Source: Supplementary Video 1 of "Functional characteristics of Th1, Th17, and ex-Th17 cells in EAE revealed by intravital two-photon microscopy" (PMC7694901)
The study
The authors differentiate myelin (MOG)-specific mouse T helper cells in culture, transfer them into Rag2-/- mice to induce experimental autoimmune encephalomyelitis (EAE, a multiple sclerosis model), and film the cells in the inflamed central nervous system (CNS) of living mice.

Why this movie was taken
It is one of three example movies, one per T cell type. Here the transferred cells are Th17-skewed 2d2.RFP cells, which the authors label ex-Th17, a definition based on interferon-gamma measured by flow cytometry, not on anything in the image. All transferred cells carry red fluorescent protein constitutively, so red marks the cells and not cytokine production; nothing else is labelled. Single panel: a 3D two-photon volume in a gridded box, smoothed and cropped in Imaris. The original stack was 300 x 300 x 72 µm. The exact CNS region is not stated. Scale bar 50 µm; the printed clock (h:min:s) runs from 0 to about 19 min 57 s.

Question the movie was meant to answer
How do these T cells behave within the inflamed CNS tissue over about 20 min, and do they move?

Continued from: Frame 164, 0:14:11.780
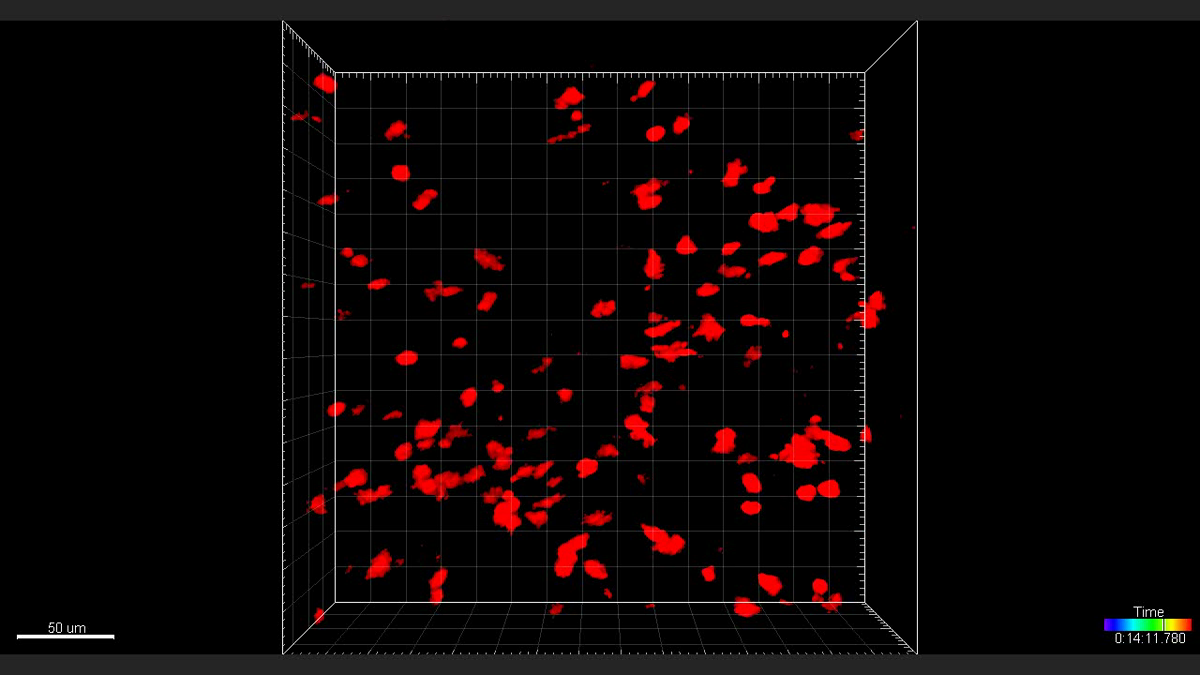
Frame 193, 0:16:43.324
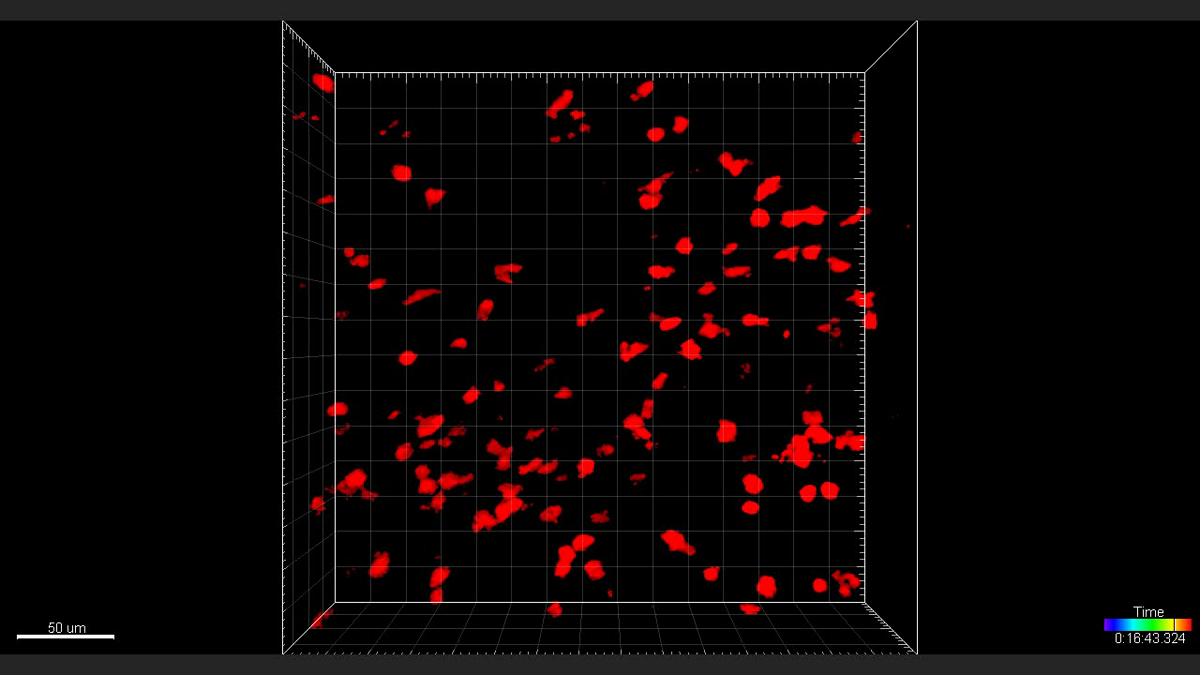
The T cells keep alternating pauses with short moves, and the long-distance runner, now halted, fades from view. Near the upper left it stays within about 3 µm per step of its stopping place, shrinks, and is reduced to specks by the end of this interval. It probably left the imaged depth or fell below the visible signal; death cannot be excluded. Its fading is sharper than the general loss, since visible cell area drops by about 17% across the tissue and by about 10% in cells that never move.

The large irregular body stays on its site past 16 minutes. It first joins its neighbours in a broad mass as a cell closes up beside it, and then these neighbours part again, leaving a ragged fringe on the body's far side. So traffic continues around a fixed site, but the fringe could be probing or weakening signal. The rounded pair beneath it hardly changes position, so local tissue shift is not the cause.

In the upper centre, the angular cell holds for a minute, then stretches and advances about 8 µm, again stop-and-go. Another cell to its left covers about 11 µm in even steps. An upright cell turns sideways with little travel, probably re-polarising. The flattened central cells regain compact outlines together, which favours the earlier suspicion of scan motion.

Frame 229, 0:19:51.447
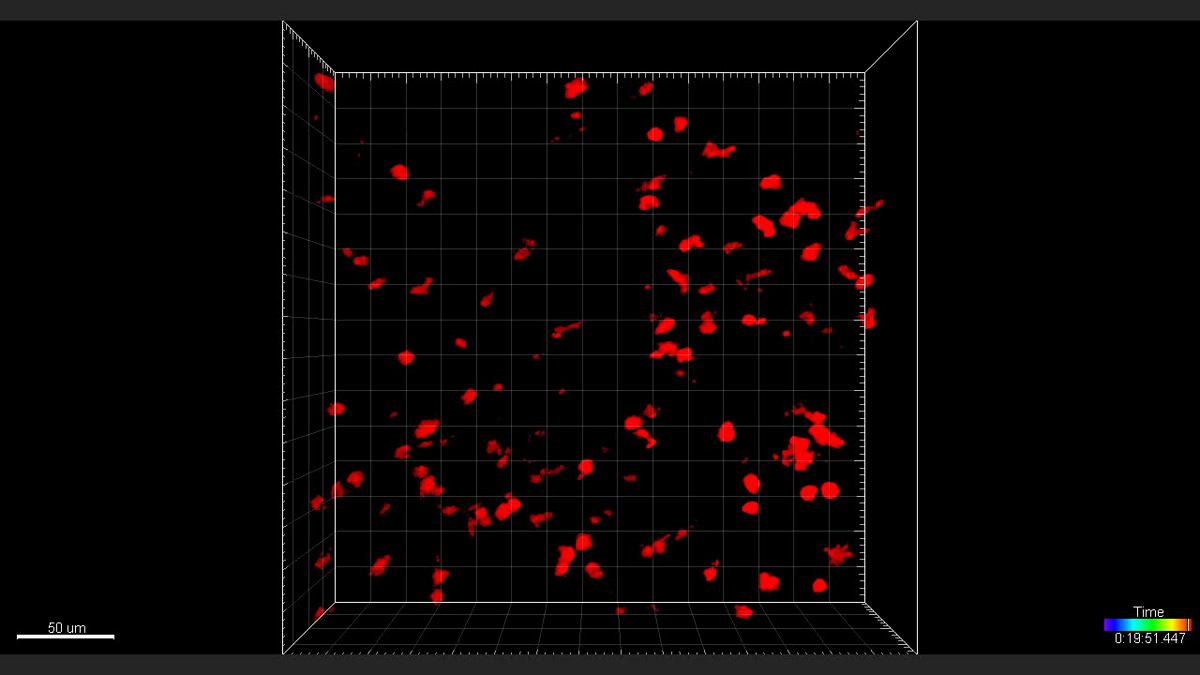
The T cells still show both states, some crawling and others held, but the tissue is fading around them. Visible cell area falls by about a quarter over these three minutes, step by step, and cells that never move shrink as well. The left side, especially the lower left, fades most, so many bodies there look small or fragmented; lost signal or depth is likelier than simultaneous death.

Near the centre, one cell first joins a neighbour above it in an oblique band, then a minute later leaves that contact and meets the cell beside it, another brief partner exchange. Near the top, a stretched cell swings about 12 µm along its long axis and becomes more compact, returning to where it sat several minutes earlier. It has moved back and forth like this before, so it looks confined or patrolling a short path rather than advancing. At the lower right corner, a fragmented cell, if the same one, shifts about 15 µm and becomes spiky; the spikes could be protrusions or partial signal. Low in the centre, a compact body forks and then draws out into a beaded strand, either one cell squeezing or several separating.

The large, fringed body and the rounded pair stay in place. This fits durable adhesion, perhaps antigen-driven, but trapping remains possible.

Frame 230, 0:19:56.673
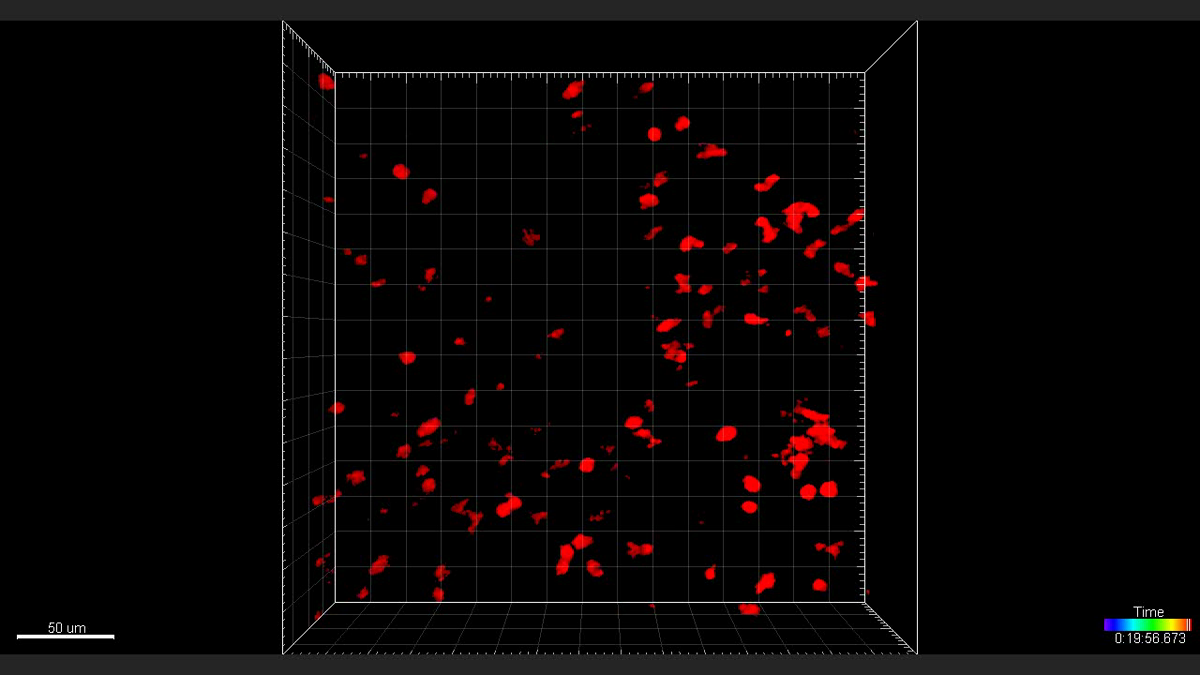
The T cells mostly hold their ground in this last step while their signal drops again. The clock advances only five seconds, but the volume updates about once a minute, so these shifts cannot be converted to speeds by the clock. Visible cell area falls by about 16%, and cells that never move shrink too, so much of the apparent thinning and break-up is lost signal rather than behaviour.

Real movement persists. Right of centre, an upright cell that stays bright turns sideways without leaving its spot, probably re-polarising. Low in the centre, the beaded strand shortens from about 25 to 13 µm as its main body moves about 8 µm away from the trailing beads, which vanish. That fits a crawling cell pulling in its rear, or beads that have become too faint to see.

The large fringed body divides further into lobes while the rounded pair below stays put. Several cells around a shared site would look like this, but so would one dimming mass, so the lobes do not settle which it is. The spiky cell at the lower right corner thins to fragments, which suggests its spikes were partial signal.

Overall, these cells do move, but through stop-and-go crawling alongside lasting local arrest. Whether antigen causes that arrest, this movie cannot show.

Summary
MOG-specific, Th17-skewed T cells have already infiltrated the CNS at time zero, with roughly a hundred in view. In other EAE work, such cells crawl in an amoeboid way and are reactivated by MHC class II-bearing cells; blocking MHC class II in spinal cord tissue freed many arrested T cells (PMC5116921). Here crawling and arrest coexist throughout. From minute to minute, about six in ten cells stay within 3 µm of where they were. By 4:47 the large mass at the lower edge has broken up, and the central groups keep changing neighbours. One lone cell near the top leaves a group at about 4:47 and runs about 66 µm almost straight between 5:45 and about 13:20, near 9 µm/min, then stops and by 16:43 has faded to specks. Others make short moves broken by pauses, as at 16:43. Chains and bands form and split within minutes, so most are temporary gatherings of several cells. Meanwhile many rounded cells, notably the pair at the lower right, hold position for the full 20 minutes, and the irregular body above them stays on site. Visible cell area falls by about 70% over the film, gradually and faster after about 10 minutes, most on the left. Cells that never move lose about half of theirs, so bleaching, failing focus or a change of imaged depth is likelier than mass death, though departing cells may contribute.

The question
Yes, some of these T cells move, while many barely leave their places over 20 minutes. Comparing 0:00 with 4:47 and 8:32 shows the central and lower groups rearranging, while isolated cells at the upper left and the lower-right pair remain nearly fixed through 14:11 and 19:56. A dozen isolated cells followed to the end shift only 5–9 µm, nearly all in the same direction, which is slow common drift and cannot explain the larger moves. The pattern resembles Th17 cells in the spinal subarachnoid space, which move stop-and-go and include a stationary fraction of about 20% (PMC6813462). The movie answers whether they move clearly, but how they behave only partly. About one volume a minute makes identities uncertain in crowds, the projection hides depth, and the fading makes late shape changes unreliable. No partners, activation or cytokines are visible, and one movie cannot rank ex-Th17 cells against Th1 or Th17 cells.

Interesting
First, the irregular body persists for 20 minutes while neighbouring cells join and leave it. It could be several T cells around a shared antigen-presenting cell, or a dying or engulfed cell. Persistence is clear; the cause is not, and its late fringe and lobes appear as the signal falls, so they say little. Labelling MHC class II cells, adding a calcium or NFAT reporter and a death dye, and blocking MHC class II would separate these.

Second, many rounded cells stay still beside mobile ones, and a fast runner can halt within a minute. The still cells may be antigen-arrested, trapped, inside vessels or unhealthy. The arrest is well supported, but its cause is open. A vessel dye, a viability dye and transferred T cells of irrelevant specificity would test this.

Third, cells repeatedly line up end to end, as in the curved file at 3:49 that splits by 4:47. They may share a vessel wall or fibre path, but chance overlap is plausible, so I am only weakly confident. Faster imaging with labelled vessels and collagen, compared with randomised tracks, would test it.

